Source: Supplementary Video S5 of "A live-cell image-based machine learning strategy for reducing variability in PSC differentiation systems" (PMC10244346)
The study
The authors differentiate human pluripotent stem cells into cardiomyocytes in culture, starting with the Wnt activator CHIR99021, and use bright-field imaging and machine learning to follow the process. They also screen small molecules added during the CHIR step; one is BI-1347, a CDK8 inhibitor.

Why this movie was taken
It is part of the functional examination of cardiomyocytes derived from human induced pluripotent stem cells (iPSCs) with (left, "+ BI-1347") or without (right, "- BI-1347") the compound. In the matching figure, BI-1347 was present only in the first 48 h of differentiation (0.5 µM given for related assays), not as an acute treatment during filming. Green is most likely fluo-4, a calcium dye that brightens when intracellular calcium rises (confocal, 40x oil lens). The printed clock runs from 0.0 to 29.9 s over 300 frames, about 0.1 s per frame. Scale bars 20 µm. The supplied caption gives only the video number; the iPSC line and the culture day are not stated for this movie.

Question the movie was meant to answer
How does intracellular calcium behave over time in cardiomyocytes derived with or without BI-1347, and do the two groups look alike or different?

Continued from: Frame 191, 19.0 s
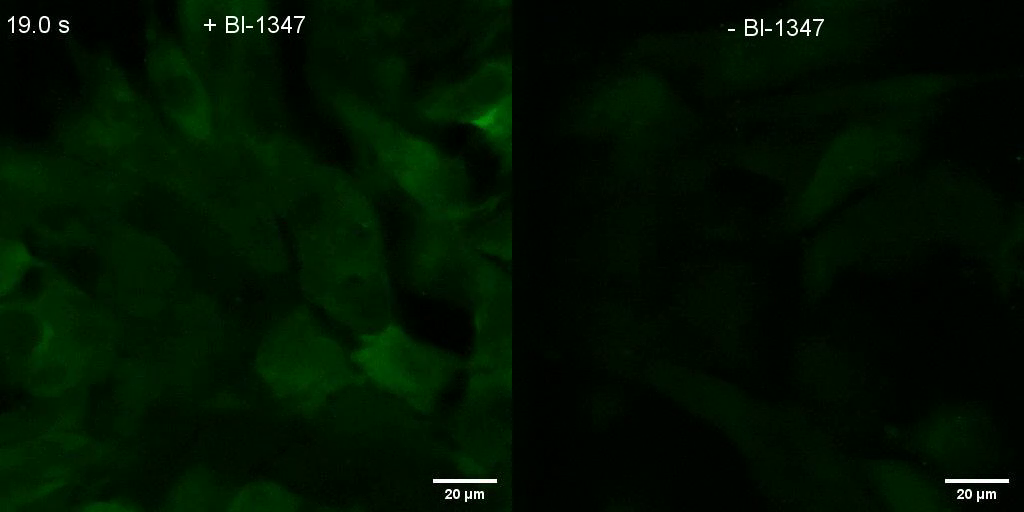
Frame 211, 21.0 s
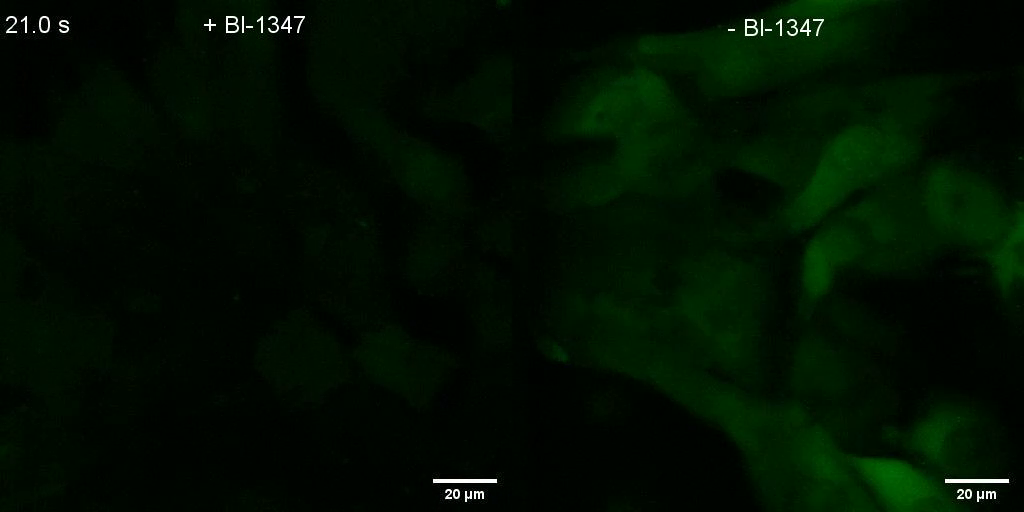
The untreated cardiomyocytes fire a seventh shared calcium transient, going from near baseline at 20.7 s to lit across the field at 21.0 s. A rounded cell beside the dark gap still has a darker centre, probably a nucleus not yet filled. No clear slow brightening precedes the beat, so a diastolic calcium rise again gains no support.

The BI-1347-derived cells peak near 19.3 s and approach baseline by 20.7 s. The angular cell starts brighter than its compact neighbour, is dimmer by 20.0 s, but matches or slightly exceeds it near rest. At 20.0 s its remaining signal gathers in a rounded spot, probably its nucleus, while the compact cell glows evenly. This fits the compact cell holding a larger share of slow nuclear signal, so the crossover need not mean different SERCA or exchanger activity.

The untreated mean interval is now about 3.15 to 3.24 s, so both rhythms remain regular, with no missed or extra beats.

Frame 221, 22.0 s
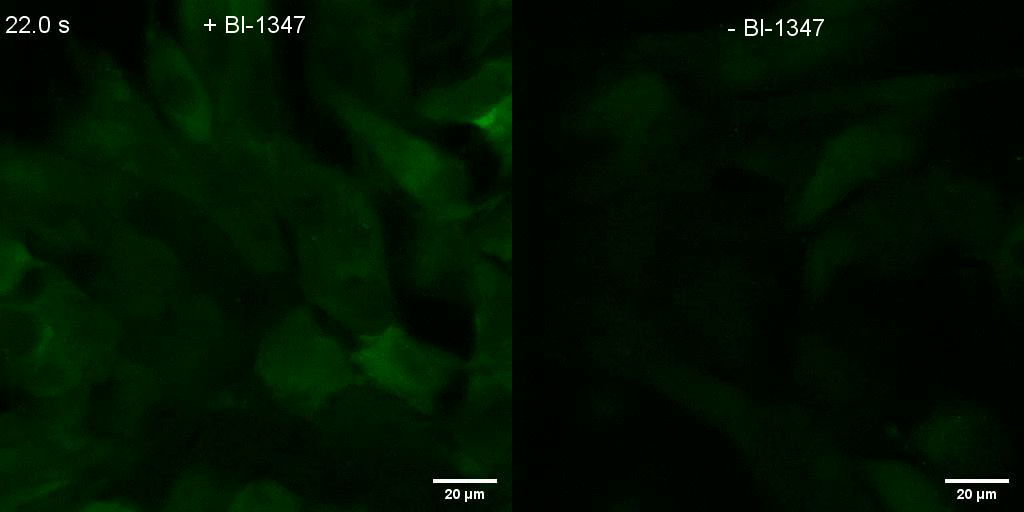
The BI-1347-derived cardiomyocytes fire an eighth shared calcium transient, going from near baseline at 21.8 s to lit across the field at 22.0 s. Nuclei in the upper spindle-shaped cell and the left-edge cell are still darker than their cytosol, so calcium release is recent. Local releases are fainter than before the early beats: the lower-left cell brightens at its end at 21.1 to 21.2 s, and the tip of the upper spindle-shaped cell at 21.8 s. Both are sites that released earlier, so they are probably real, but smaller calcium release and bleached dye would look the same.

The untreated cells clear their seventh transient. Their broad cells are already dimming at 21.2 s, while the narrow cell beside the dark gap still holds near its peak and is visible at 21.8 s. Thickness or dye load that merely scaled brightness would not shift this timing, so slower removal, dye buffering or a larger nuclear contribution is likelier.

The BI-1347 mean interval is now about 2.99 to 3.0 s, still steady.

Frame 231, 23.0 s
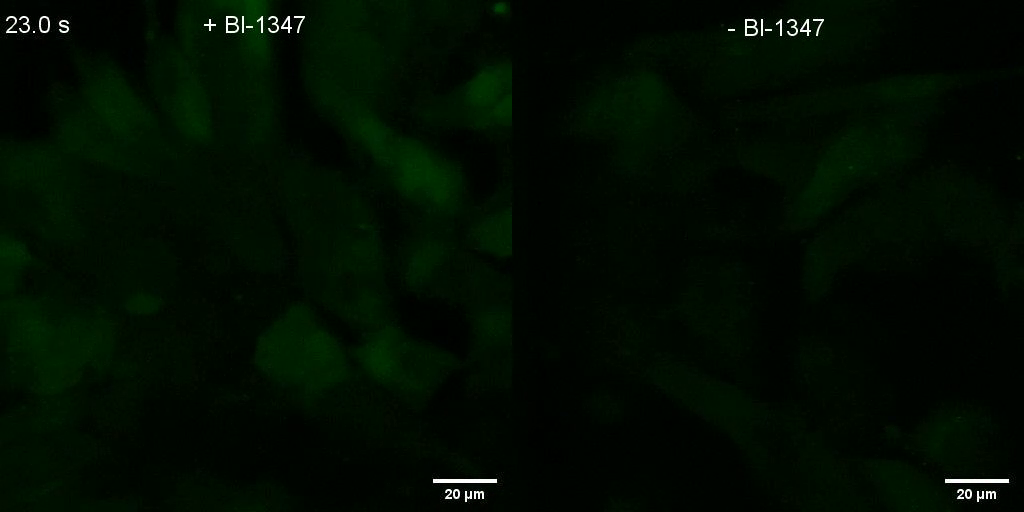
The BI-1347-derived cardiomyocytes complete their eighth calcium transient. Signal keeps building to about 22.4 s, then falls clearly from 22.6 s, with SERCA and sodium-calcium exchange probably outpacing release and entry. By 23.0 s the large central cell is close to baseline, while the compact and spindle-shaped cells still glow.

The order of loss within cells again fits a slow nuclear compartment. The left-edge nucleus, darker than its cytosol at 22.0 s, has evened out by about 22.5 s. The bright margin near the upper dark gap is gone by 23.0 s, leaving rounded spots, and a small oval body right of the left-edge cell stands out only as its surroundings dim. These are probably nuclei, although a small dye-retaining compartment could look similar. The angular cell matches its compact neighbour near 22.7 s and is dimmer afterwards, as on earlier beats.

The untreated cells stay quiet at resting dye level, 2.0 to 2.3 s after their last upstroke, still within their usual interval.

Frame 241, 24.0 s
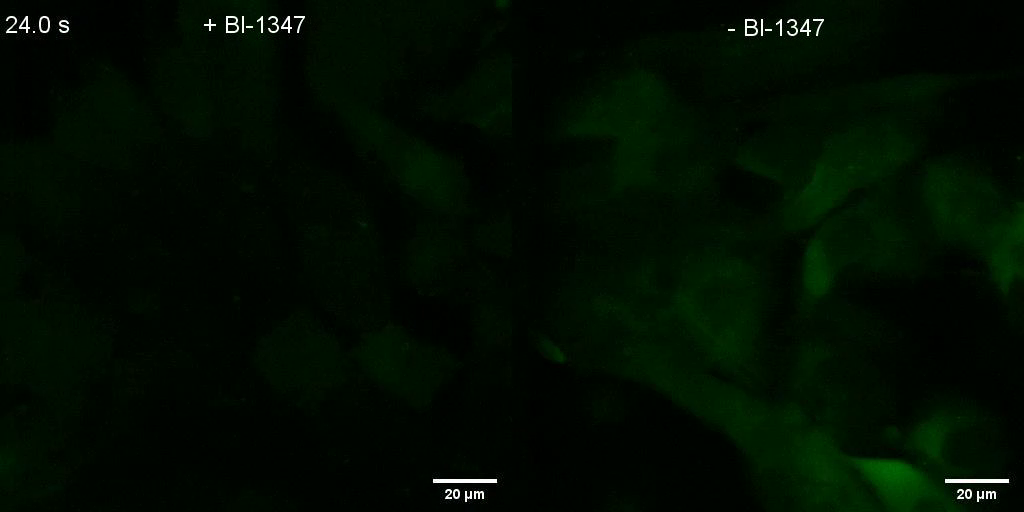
The untreated cardiomyocytes fire an eighth shared calcium transient, staying near baseline through 23.9 s and lighting across most of the field by 24.0 s. This frame catches the beat early. The broad cell beside the dark gap is brighter around its centre than within it, as expected if calcium has not yet filled the nucleus. The spindle-shaped cell at the upper edge has barely risen while cells along the lower edge are already bright. On other beats the boundary between lit and dark has fallen across other cells, always as a level line, so the top-to-bottom scan explains this lag better than late excitation of that cell. No slow brightening precedes the beat, so a diastolic calcium rise remains unsupported.

The BI-1347-derived cells finish clearing. Their small oval body fades into the background by about 23.7 s, and the angular and compact cells converge near rest. The lower-left cell brightens faintly at one end at 23.8 to 24.0 s, probably another local release.

The untreated mean interval is now about 3.17 s, still steady and slightly longer than in the BI-1347 field.

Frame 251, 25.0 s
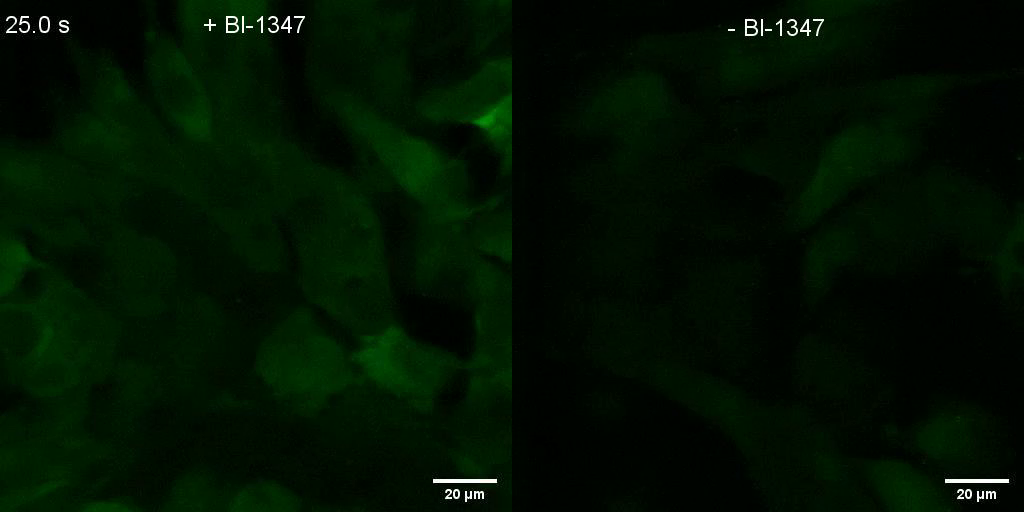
The untreated cardiomyocytes complete their eighth calcium transient, and the BI-1347-derived cells fire their ninth. In the untreated field, the upper spindle-shaped cell is as bright as the rest by 24.2 s, as expected if it was only scanned earlier in the upstroke. Signal peaks around 24.2 s, then falls clearly by 24.5 s as removal, probably by SERCA and sodium-calcium exchange, outpaces release. The large flat cell is near baseline by 24.7 s, while narrower cells still glow.

Beside the dark gap, the narrow cell's bright strip rises first. A rounded body at its upper end lights by 24.2 s and outlasts the strip by 24.8 s, probably a nucleus filling and emptying late. A small dark centre in the rounded cell farther right persists to about 24.7 s, so it may be a dye-excluding compartment rather than only an unfilled nucleus.

The BI-1347-derived cells stay near baseline through 24.8 s, without a left-edge patch, then light throughout by 25.0 s with several nuclei still dark. Their mean interval remains about 2.99 to 3.0 s.

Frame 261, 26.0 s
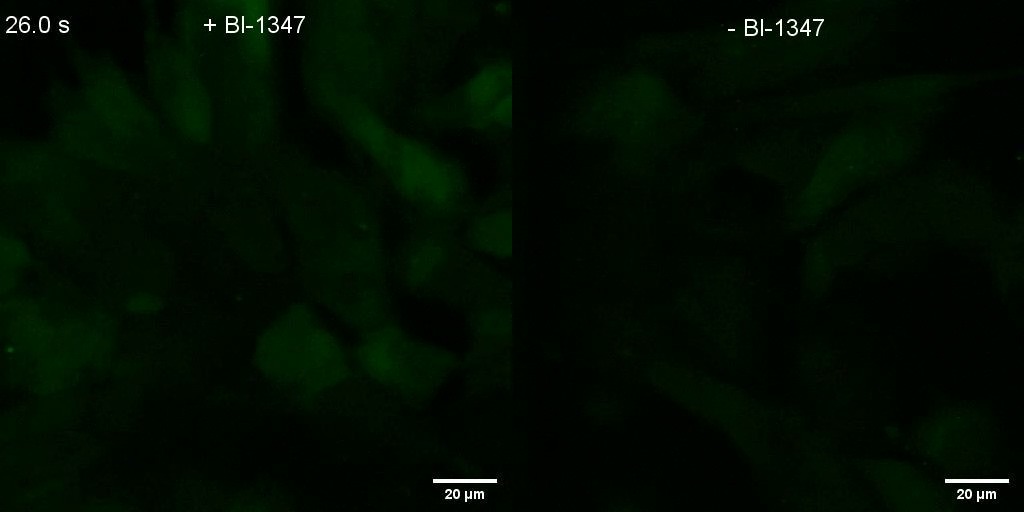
The BI-1347-derived cardiomyocytes complete their ninth calcium transient on the same schedule as the eighth. Signal builds until about 25.4 s, is still near peak at 25.5 s, then falls clearly by 25.7 s as removal overtakes release and entry. The large central cell is close to baseline by 26.0 s, about a second after the upstroke.

Timing again differs within cells. The bright margin near the upper dark gap is already dimming at 25.5 s, while the wide part of the neighbouring spindle-shaped cell is near its brightest, probably because its nucleus fills late. The small oval body and a rounded patch above the lower dark gap stand out only as surrounding cytosol clears, as late-emptying nuclei would.

The angular cell falls below its compact neighbour by 26.0 s. Their outlines barely shift, so sideways contraction is unlikely to explain the crossover, though movement through the focal plane could contribute.

The untreated cells stay quiet at resting dye level, 2.0 to 2.2 s after their last upstroke.

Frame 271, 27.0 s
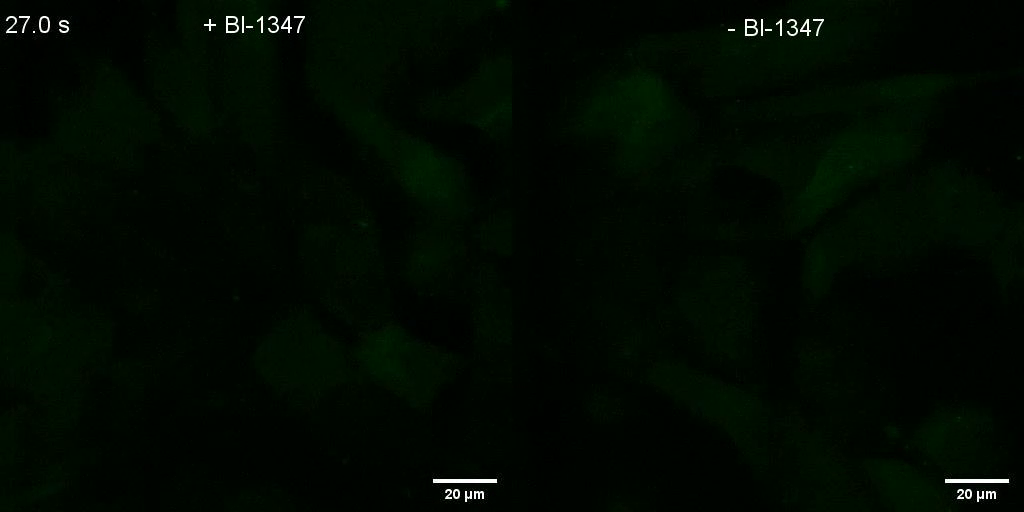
The BI-1347-derived cardiomyocytes finish relaxing to diastolic calcium, with the fall slowing as less calcium remains to be removed. Most of the remaining signal is lost by about 26.5 s, and little changes from 26.7 to 27.0 s. The small oval body fades by about 26.7 s, while the wide part of the spindle-shaped cell levels off still faintly visible. That cell's resting signal is now about half again its early level although its transients have shrunk, so plain bleaching does not describe it; incomplete clearance or a gain in non-responsive dye signal could.

The angular cell, dimmer than its compact neighbour at 26.0 s, is slightly brighter by 27.0 s, as it was near rest before. Dye load or thickness probably sets that resting order, while the compact cell's later loss of signal creates the temporary reversal.

The untreated cells hold steady throughout, at resting dye fluorescence with no slow diastolic rise. They are 3.0 to 3.2 s past their last upstroke and have not fired again, still consistent with their usual interval.

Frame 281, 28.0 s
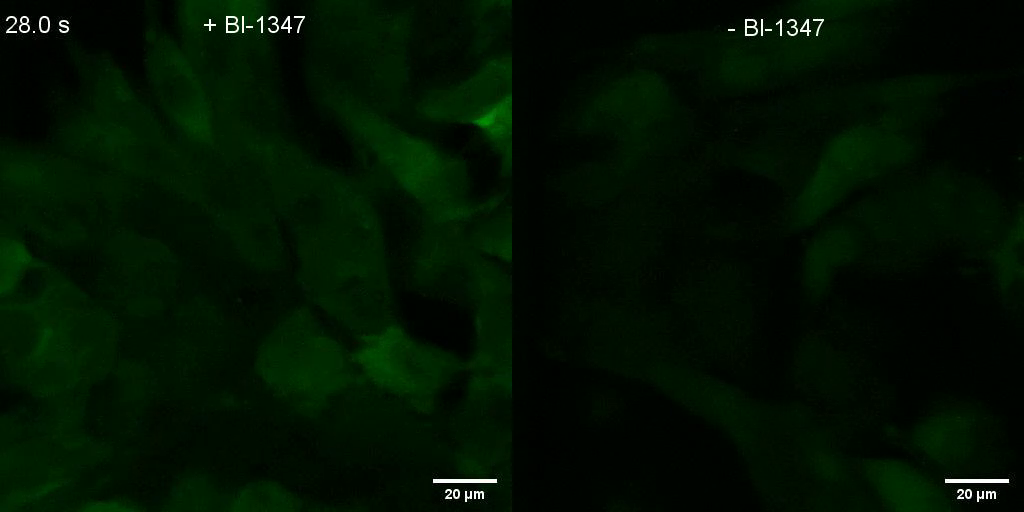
The untreated cardiomyocytes fire and largely clear a ninth calcium transient, and the BI-1347-derived cells then begin their tenth. The untreated upstroke falls between 27.0 and 27.2 s, removal overtakes release by about 27.5 s, and the broad flat cell is near baseline by 27.8 s. The thin end of the elongated lower cell is bright at 27.2 to 27.3 s but nearly gone by 27.5 s. A thin process has much membrane per volume, so it could extrude calcium quickly, though contraction moving it out of focus would look similar.

Beside the dark gap, the narrow cell's strip again leads its rounded upper body. A faint rounded patch below it outlasts its surroundings, so part of that gap probably holds a thin cell and its nucleus.

The BI-1347 field is near baseline through 27.8 s, then lit with nuclei still dark at 28.0 s. Mean intervals are 2.98 to 3.02 s with BI-1347 and 3.15 to 3.21 s without. Each untreated beat's lag behind its BI-1347 counterpart has grown from about 0.8 to 2.2 s, confirming a rate difference between these fields, not its cause.

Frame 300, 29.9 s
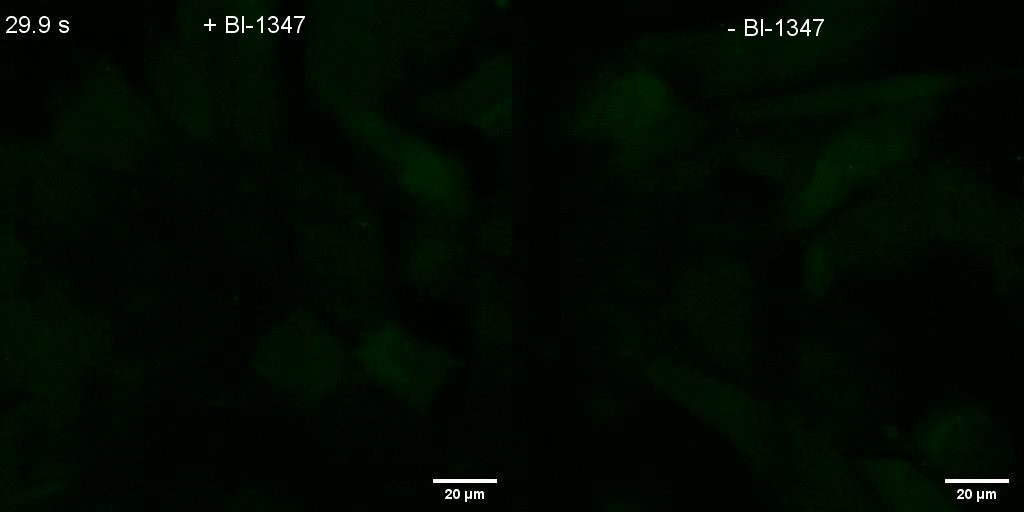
The BI-1347-derived cardiomyocytes complete their tenth calcium transient and return to diastolic levels. Signal peaks around 28.4 s, begins falling by 28.5 s and is mostly lost by 29.0 s, leaving a slow tail. The bright margin near the upper dark gap again fades before the wide, probably nuclear part of the spindle-shaped cell, and the angular cell dips below its compact neighbour at 29.0 s, then recovers its small lead near rest.

The untreated cells do not fire a tenth time, but at 2.7 to 2.9 s after their last upstroke they are not yet due. A thin process looks slightly clearer late on, perhaps settling back into focus as it relaxes.

Over 30 s, both groups show regular, field-wide transients with a fast rise and slower clearance, ten with BI-1347 and nine without. Early CDK8 inhibition therefore did not prevent these cells from becoming rhythmic and apparently coupled. The transient stayed longer in the BI-1347 field on every beat, about 0.9 s at half height against 0.6 s. In both fields its height fell to about half the first beat while mean resting signal hardly changed. Bleaching probably contributes, but a real fall in calcium release is possible. The rate, duration and any amplitude differences need replicate fields and normalized fluorescence.

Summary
Both cultures contain excitable iPSC-derived cardiomyocytes that cycle calcium together. An action potential, probably spreading through gap junctions, would open L-type channels and trigger sarcoplasmic reticulum release; SERCA and sodium-calcium exchange would then restore diastole. The movie shows only the calcium side. Each field fires within about one 0.1 s frame; the apparent lag of upper cells follows the top-to-bottom scan.

The BI-1347-derived cells fired ten times, every 3.0 s to within about 1%. The untreated cells fired nine times at 3.12 to 3.21 s, mean 3.17 s. No beats were skipped or added. Transient height fell to about half in both fields while mean resting signal stayed nearly flat, so bleaching is likely but may not be the whole cause. Nuclei filled after cytosol and emptied later in both groups. Between beats, single cells released calcium locally, most clearly in the BI-1347 field before 13 s. Spontaneous pacemaking is likely; outside pacing cannot be excluded, although the wandering untreated interval argues against a fixed stimulator there.

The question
Calcium behaves alike in kind: regular, field-wide transients with a fast rise, slower clearance and quiet field-wide diastole. BI-1347-derived beats show at 7.0 and 22.0 s and clearance at 17.0 s; untreated beats show at 21.0 and 24.0 s, with rest at 29.9 s. Two details differ on every beat. The untreated field beats about 6% more slowly, and the BI-1347-derived transient lasts longer, about 0.9 s against 0.6 s at half height, because it peaks later and holds; the final decay is similar, with time constants near 0.38 and 0.36 s. The movie answers partly. Cells made with early CDK8 inhibition can become rhythmic and apparently coupled. One field per group cannot assign the rate or duration difference to BI-1347, or compare amplitudes without normalized fluorescence.

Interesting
First, the longer BI-1347-derived transient. Similar decay points to longer release or entry, perhaps a longer action potential or another subtype mix, rather than slower removal. The difference is certain in these fields, its cause unknown. Voltage dye, nifedipine and several fields per group would test it.

Second, local releases before beats. Patches at the left edge, the tip of an upper spindle-shaped cell and waves along a lower-left cell recur at the same sites, and those near 12.0 s died without a beat. They are probably subthreshold ryanodine-receptor release, known as sparks in such cells (PMC3567046). They look weaker and fewer in the untreated field, but signal there is lower too. Ryanodine and simultaneous voltage imaging would show whether they pace the beat.

Third, nuclear calcium lags the cytosol, and cells sharing one upstroke clear at different speeds, as broad untreated cells repeatedly fade before narrow ones. Delayed nuclear transients, slowed because calcium must leave the nucleus to be pumped, are known in stem cell-derived ventricular cells (PMC6466844). Nuclear share, SERCA or exchanger level could each contribute. I am confident of the timing, less of the compartment; a nuclear stain and caffeine pulses in the same cells would separate these.

